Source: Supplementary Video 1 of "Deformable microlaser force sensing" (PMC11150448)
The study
The authors make dye-doped oil microdroplets that act as tiny lasers, and read the mechanical force on each droplet from its laser emission spectrum. They use the droplets in multicellular tumor spheroids and in living Drosophila larvae.

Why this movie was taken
It accompanies the force measurements in spheroids. The spheroid is made of UM-SCC-1 cells (human head and neck squamous cell carcinoma), grown by the hanging drop method with droplets mixed into the cell suspension, so that droplets end up at random places inside. Droplets for spheroids are about 10-20 µm across and stabilised with the surfactant Tween 20. The view is a single greyscale transmitted-light panel (the paper's spheroid images are differential interference contrast); there is no fluorescent marker, and no force is shown. No drug treatment is stated for this movie. The printed clock runs from 0 to 825 min over 166 frames, so about 5 min per frame. Scale bar 100 µm.

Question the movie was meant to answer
What do the spheroid and the droplets in it do over several hours, and do individual droplets behave alike?

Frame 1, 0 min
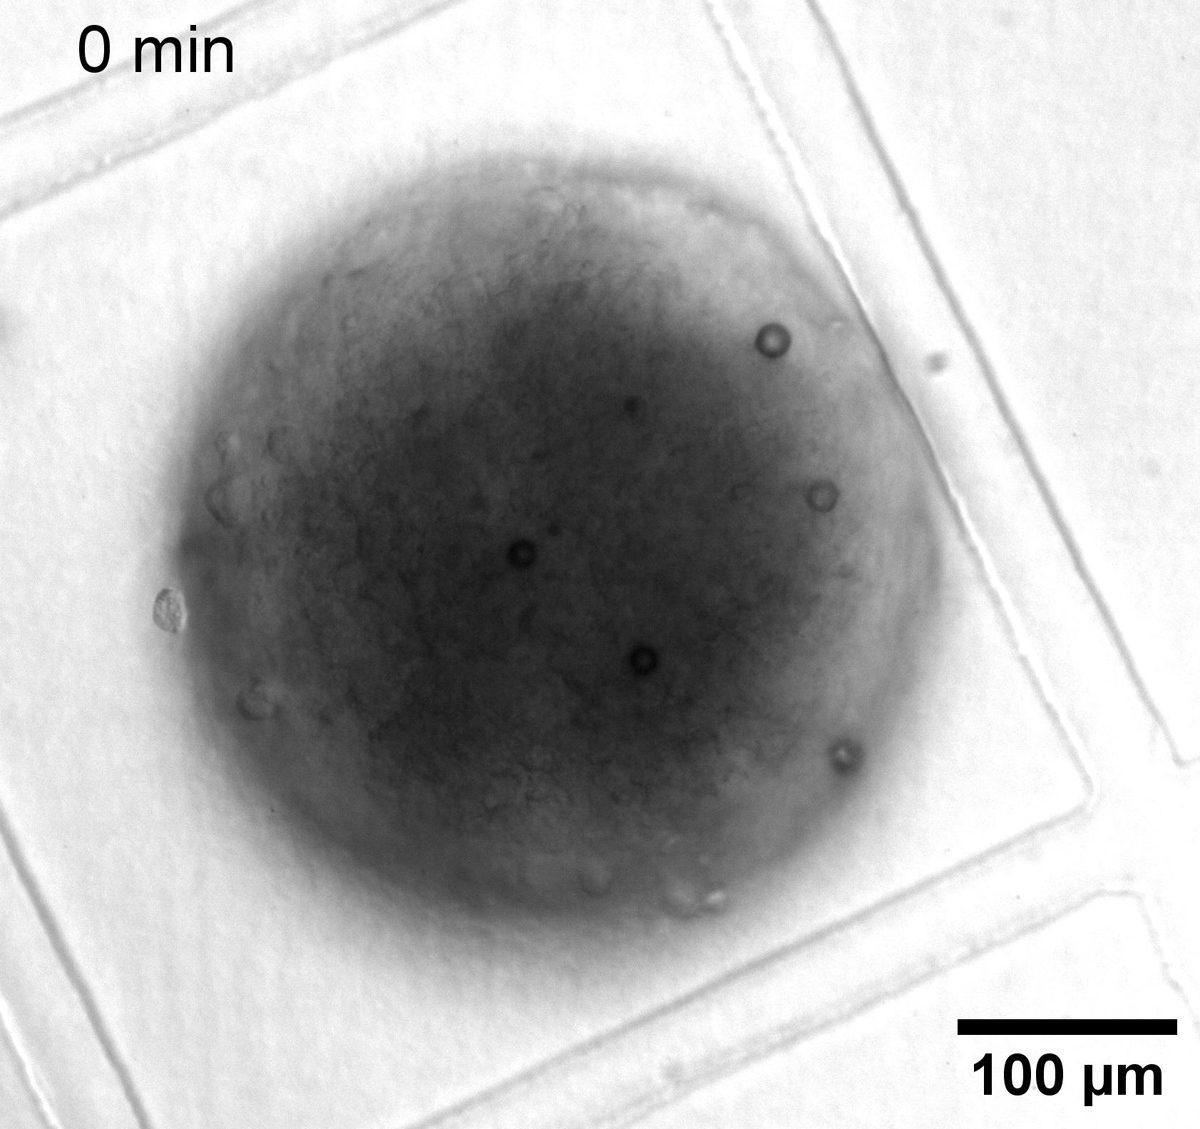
The UM-SCC-1 carcinoma cells have already compacted into one cohesive, nearly round spheroid about 350 µm across. In hanging drops, such cells typically sink together, bind through cadherins and pull on one another with actomyosin, so the aggregate behaves like a slow, viscous tissue with an effective surface tension; the smooth, rounded margin here fits that state. The centre transmits least light, mainly because the path through cells is longest there, so its darkness alone does not show necrosis. In spheroids this size, oxygen and nutrients usually fall inward and division concentrates in the outer layers, but nothing here reports that directly.

At least five oil droplets, roughly 15 µm across and about cell-sized, sit scattered among the cells, two over the dense middle and three nearer one flank, as expected from random mixing during aggregation. Their outlines look round, though micrometre-scale or smaller deformation could escape this view, and their depth is uncertain. A single granular cell lies just outside the margin, either shed or never incorporated.

Being passive, the droplets should be carried by neighbouring cells that crawl, divide or squeeze past. The experiment therefore asks whether the spheroid grows, compacts or rotates, and whether its droplets move together or follow local cell rearrangements.

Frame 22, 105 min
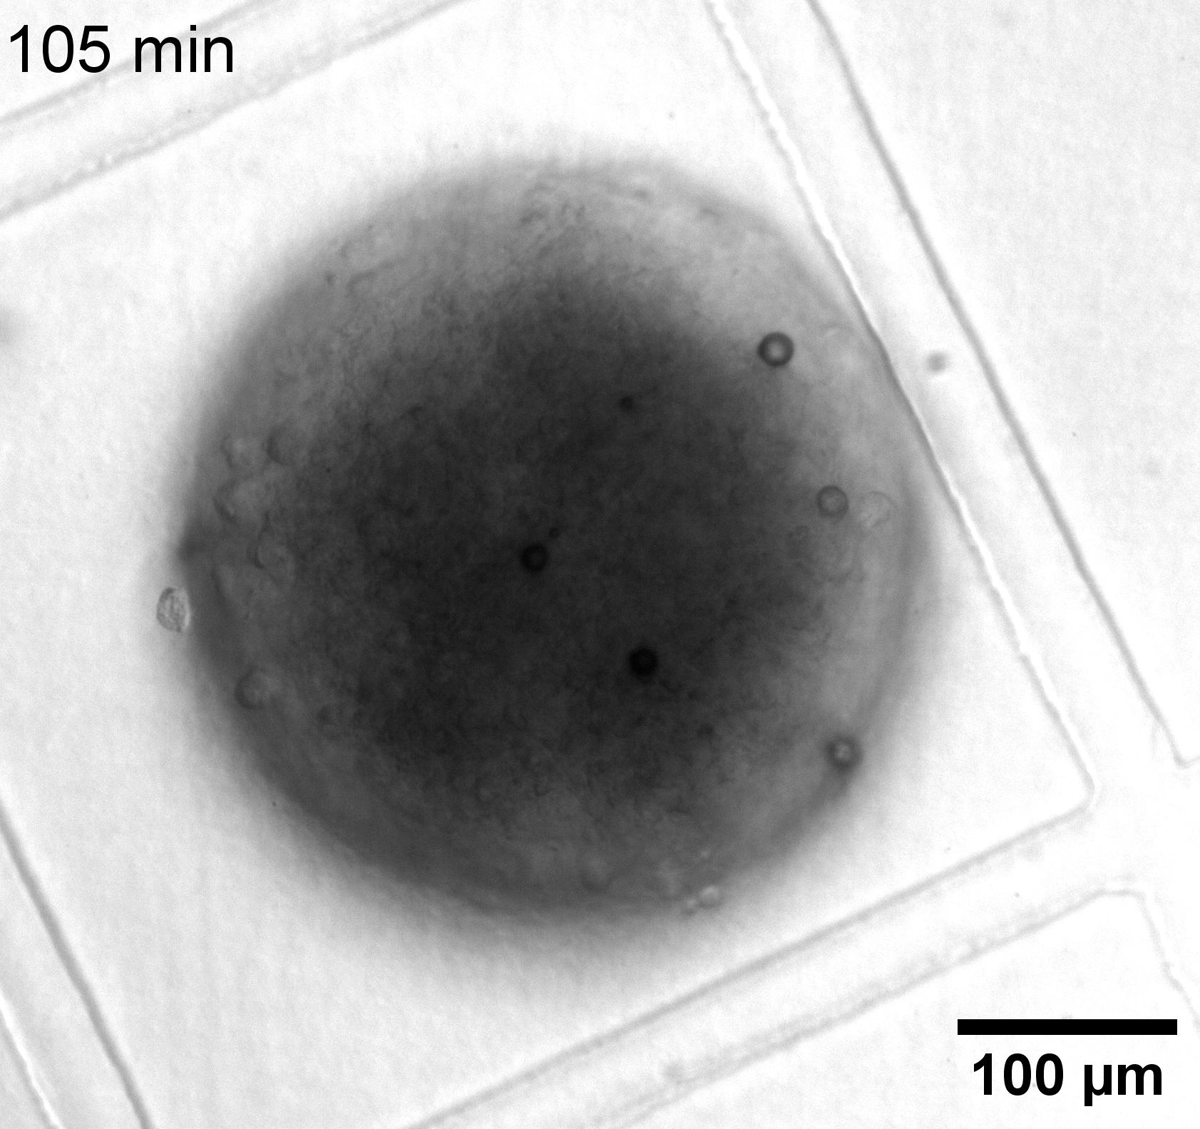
The cells are rearranging locally, carrying the droplets by different amounts, with no rotation of the spheroid as a whole. The central droplet moves about 8 µm toward the droplet-rich flank in the first 50 min, then drifts back slightly. It closes on a small speck beside it that barely moves, so its neighbours probably exchanged places or pushed it, although the two may lie at different depths. The other droplet over the dense middle stays within about 1 µm laterally; its lost bright centre suggests a small change in depth.

On the flank, the middle droplet steps about 5 µm outward between 50 and 70 min, as a rounded cell becomes visible beside it. That cell could be dividing, blebbing or being squeezed out, and may have pushed the droplet or been carried with it.

The margin draws in by a few micrometres on opposite sides, which hints at continued actomyosin-driven compaction, but the edge is too blurred for certainty.

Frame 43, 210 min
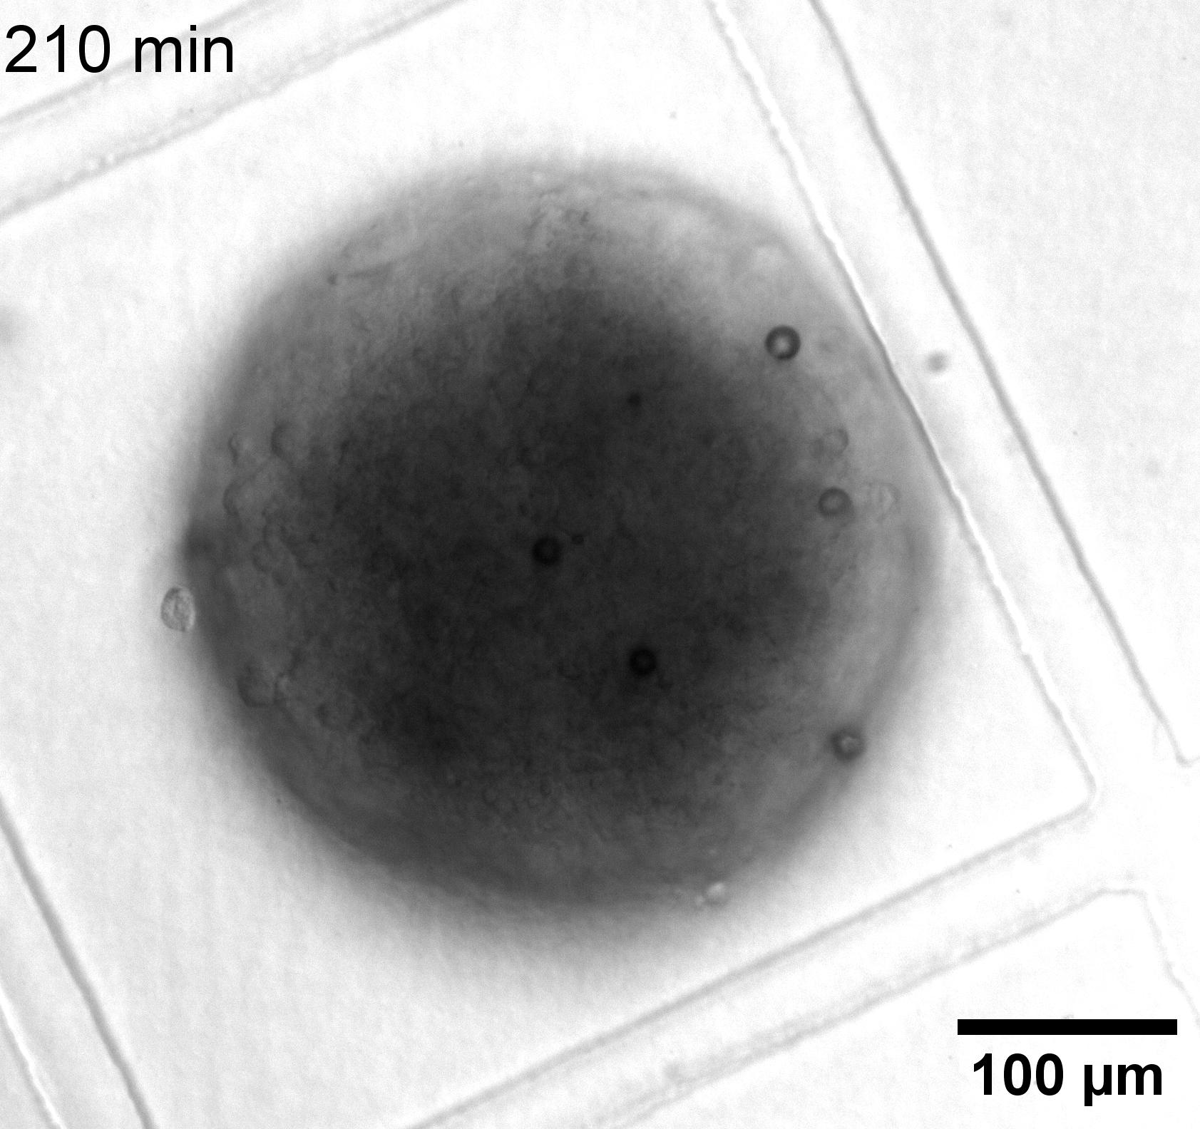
The cells around the central droplet now seem to slide and turn together as a small neighbourhood. That droplet moves about 7 µm toward the droplet-rich flank, mostly after 140 min. Its companion speck, which hardly moved before, travels about 11 µm, largely between 150 and 195 min. They stay roughly 15 µm apart while the line joining them swings by about 30°. This paired movement makes similar depths more likely, with both probably carried by one group of cells, though two objects cannot show what the cells between them do.

The spheroid does not drag all its droplets along. The two end droplets on the flank each creep about 4 µm, while the middle one and the other droplet over the dense core end within about 1 µm of where they began. The middle droplet's earlier step was therefore not the start of sustained expulsion. The rounded cell beside it fades in and out but keeps its size and becomes lobed without visibly splitting, so blebbing or crawling fits better than division. A second rounded outline appears between the middle and upper droplets by about 180 min, as another cell there rounds, bulges or enters focus.

The attached outer cell shifts inward by about 2 µm with the neighbouring margin, consistent with slight further compaction, though active tension is not measured here.

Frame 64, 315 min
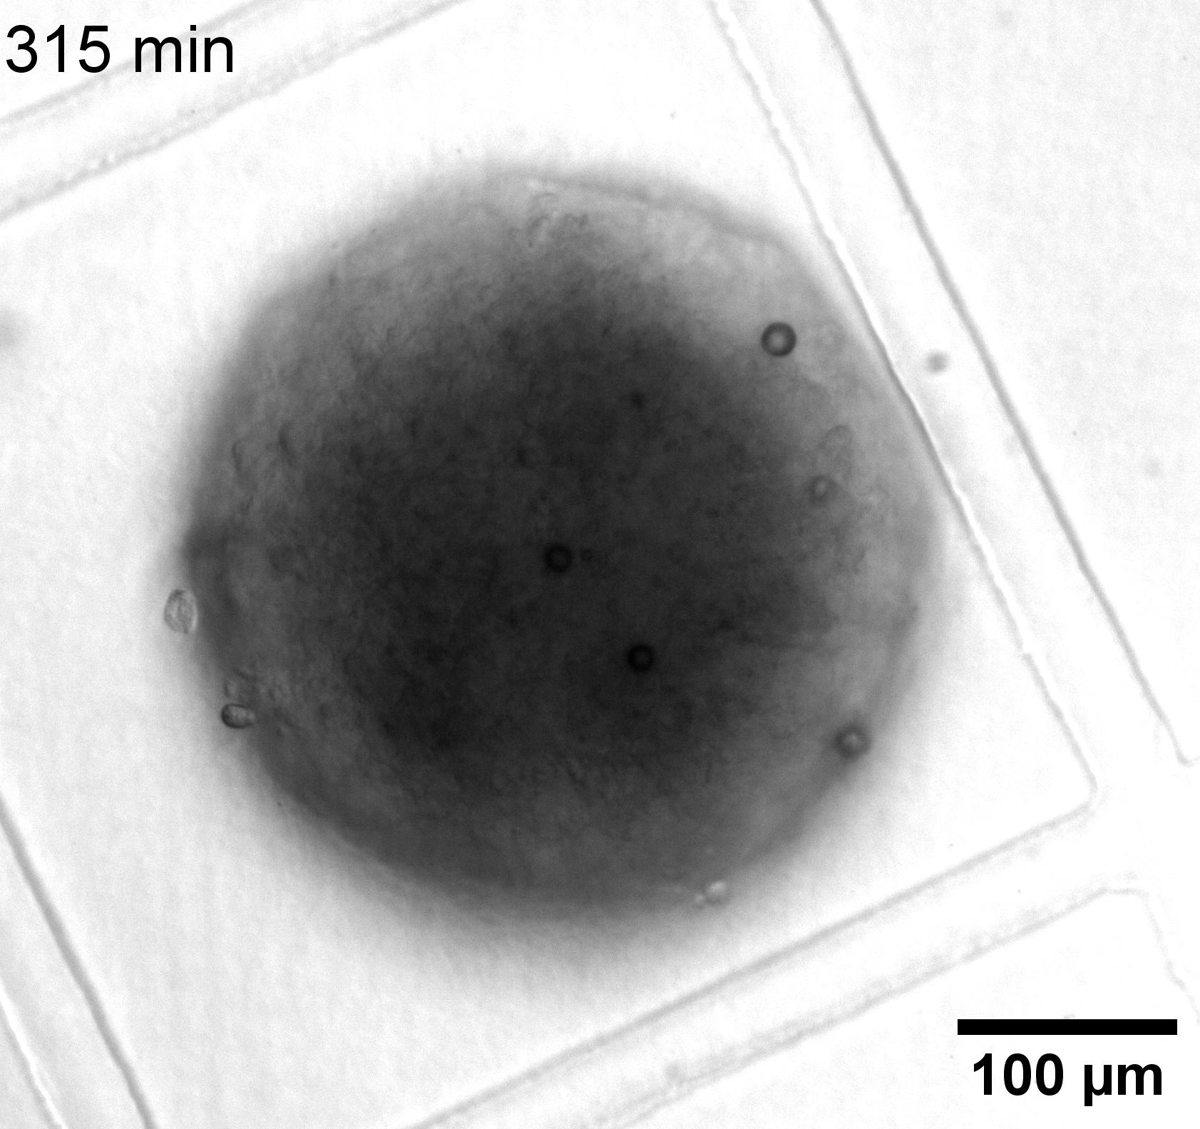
The spheroid stays round and narrows by only about 1% while its cells go on rearranging in patches, and the flank droplets show how local this is. The middle one shifts about 5 µm inward by 230 min, pauses, then slides a few micrometres along the flank after 260 min, as the rounded cell on its outer side fades. It also looks fainter and slightly smaller, probably from a change in depth. Its two flank neighbours move only 2-3 µm. Around the central droplet, the cells probably keep sliding and turning: droplet and speck travel about 6 and 9 µm, still close together, while the other core droplet moves only about 2 µm.

On the side opposite the droplet-rich flank, a cell visible just inside the margin is pushed out or crawls out. Small bulges form beside it from about 225 min, it rounds up by 290 min, and by 300-315 min it stands proud of the margin as a compact, dark-edged body with a smaller fragment next to it. The bulges fit blebbing, so the tissue may be extruding a dying or weakly attached cell, though without a death marker, blebby crawling or division remains possible.

The upper margin sharpens and becomes slightly uneven, suggesting surface cells are reshaping or shifting in depth.

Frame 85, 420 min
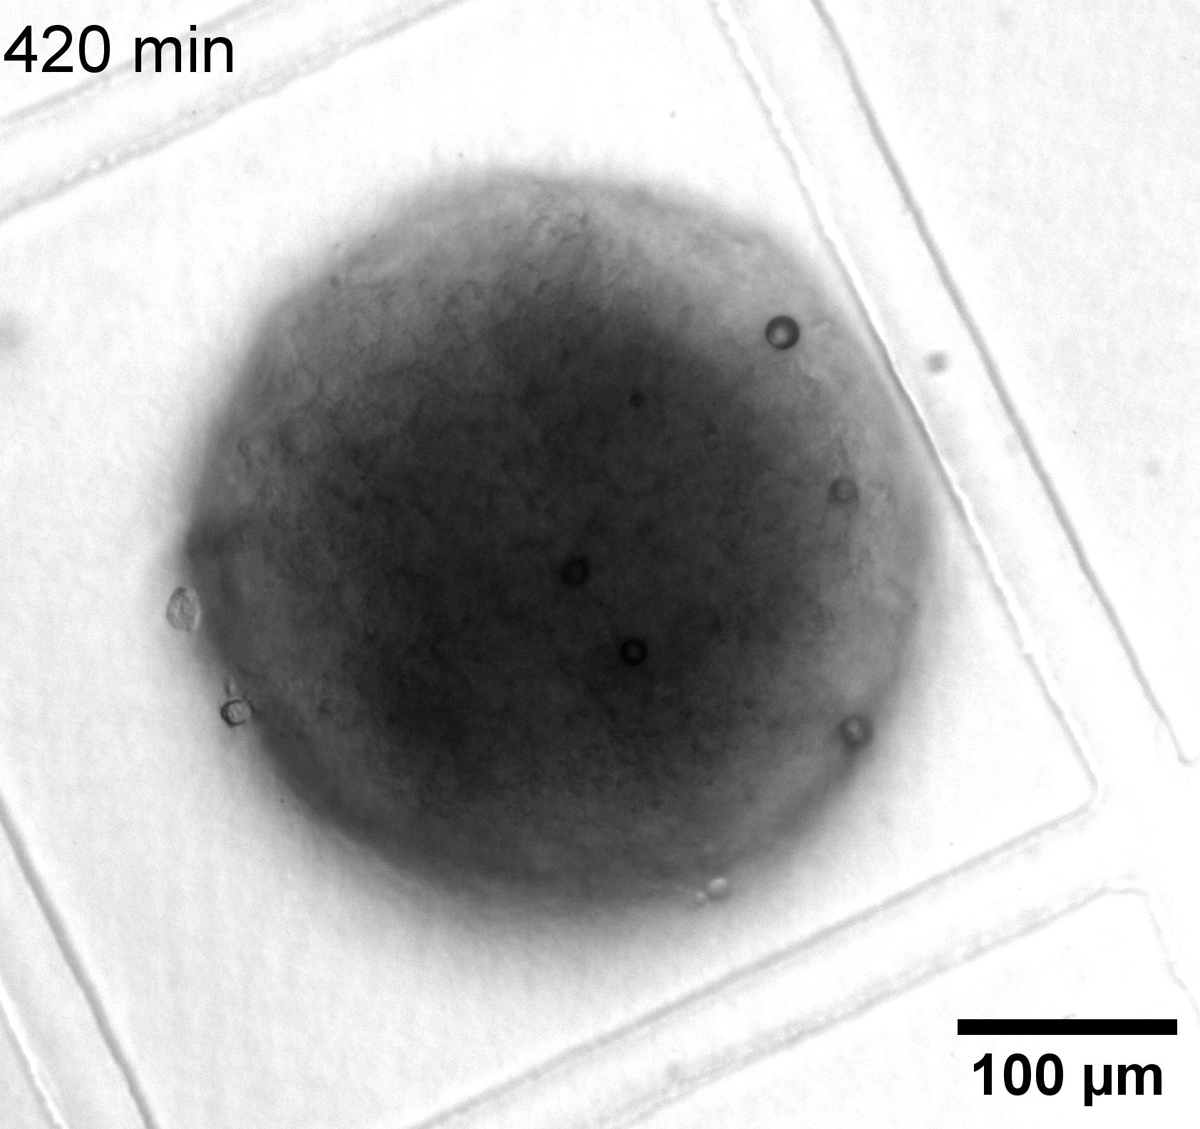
The spheroid holds its size to within about 1% while cells inside keep changing places, and the two core droplets no longer behave as mobile versus fixed. The central droplet drifts about 5 µm by 350 min, pauses, then moves about 8 µm toward the droplet-rich flank after 370 min. Its companion speck creeps about 4 µm by 390 min and then hardly advances, so the droplet closes in on it; by 420 min the two are hard to separate. The earlier paired movement was thus temporary, as expected if cell contacts keep being remade. The other core droplet creeps about 4 µm, and the pair end roughly 14 µm closer.

On the flank, the middle droplet is carried about 10 µm outward, mainly between 350 and 385 min, while its neighbours slide 3-5 µm along the margin. Patchy crawling and squeezing by cells probably drives this, since cells on the opposite margin show no matching rotation.

The cell that emerged there rounds up but neither detaches nor visibly divides by 420 min, leaving extrusion plausible but incomplete.

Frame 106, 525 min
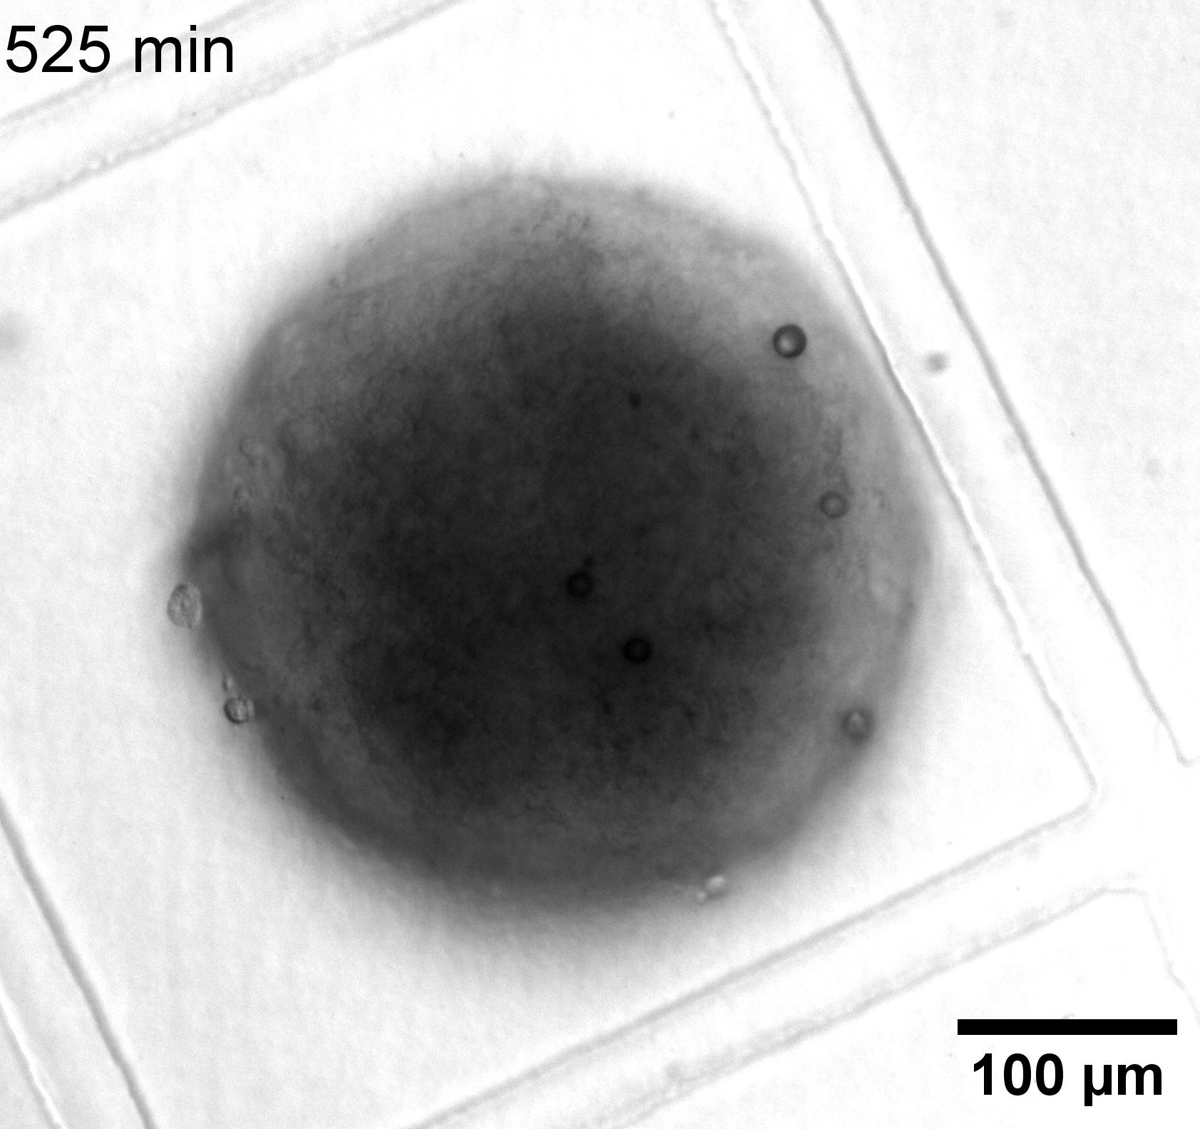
The spheroid's cells keep carrying droplets in patches without clearly changing its overall size. The central droplet moves about 5-6 µm toward the other core droplet by 455 min and pauses. Between 470 and 510 min it shifts about 4 µm away from the droplet-rich flank and then back. Its companion speck stays almost still, so the two become distinct again, about 11 µm apart. They were therefore not firmly bound; cells probably slid between them, or one passed the other at a different depth. The back-and-forth step suggests fluctuating pushes from neighbouring cells rather than steady flow, while the other core droplet ends only about 2 µm from where it began.

On the flank, the middle droplet creeps 6-7 µm along the margin and inward, partly undoing its outward step. The upper one follows by about 5 µm, keeping its distance from the middle one, while the lower one moves about 3 µm toward them, so the lower gap closes by about 8 µm. These opposed movements argue against rotation and fit local cell rearrangement.

The rounded cell on the opposite margin remains attached, so extrusion is still unconfirmed.

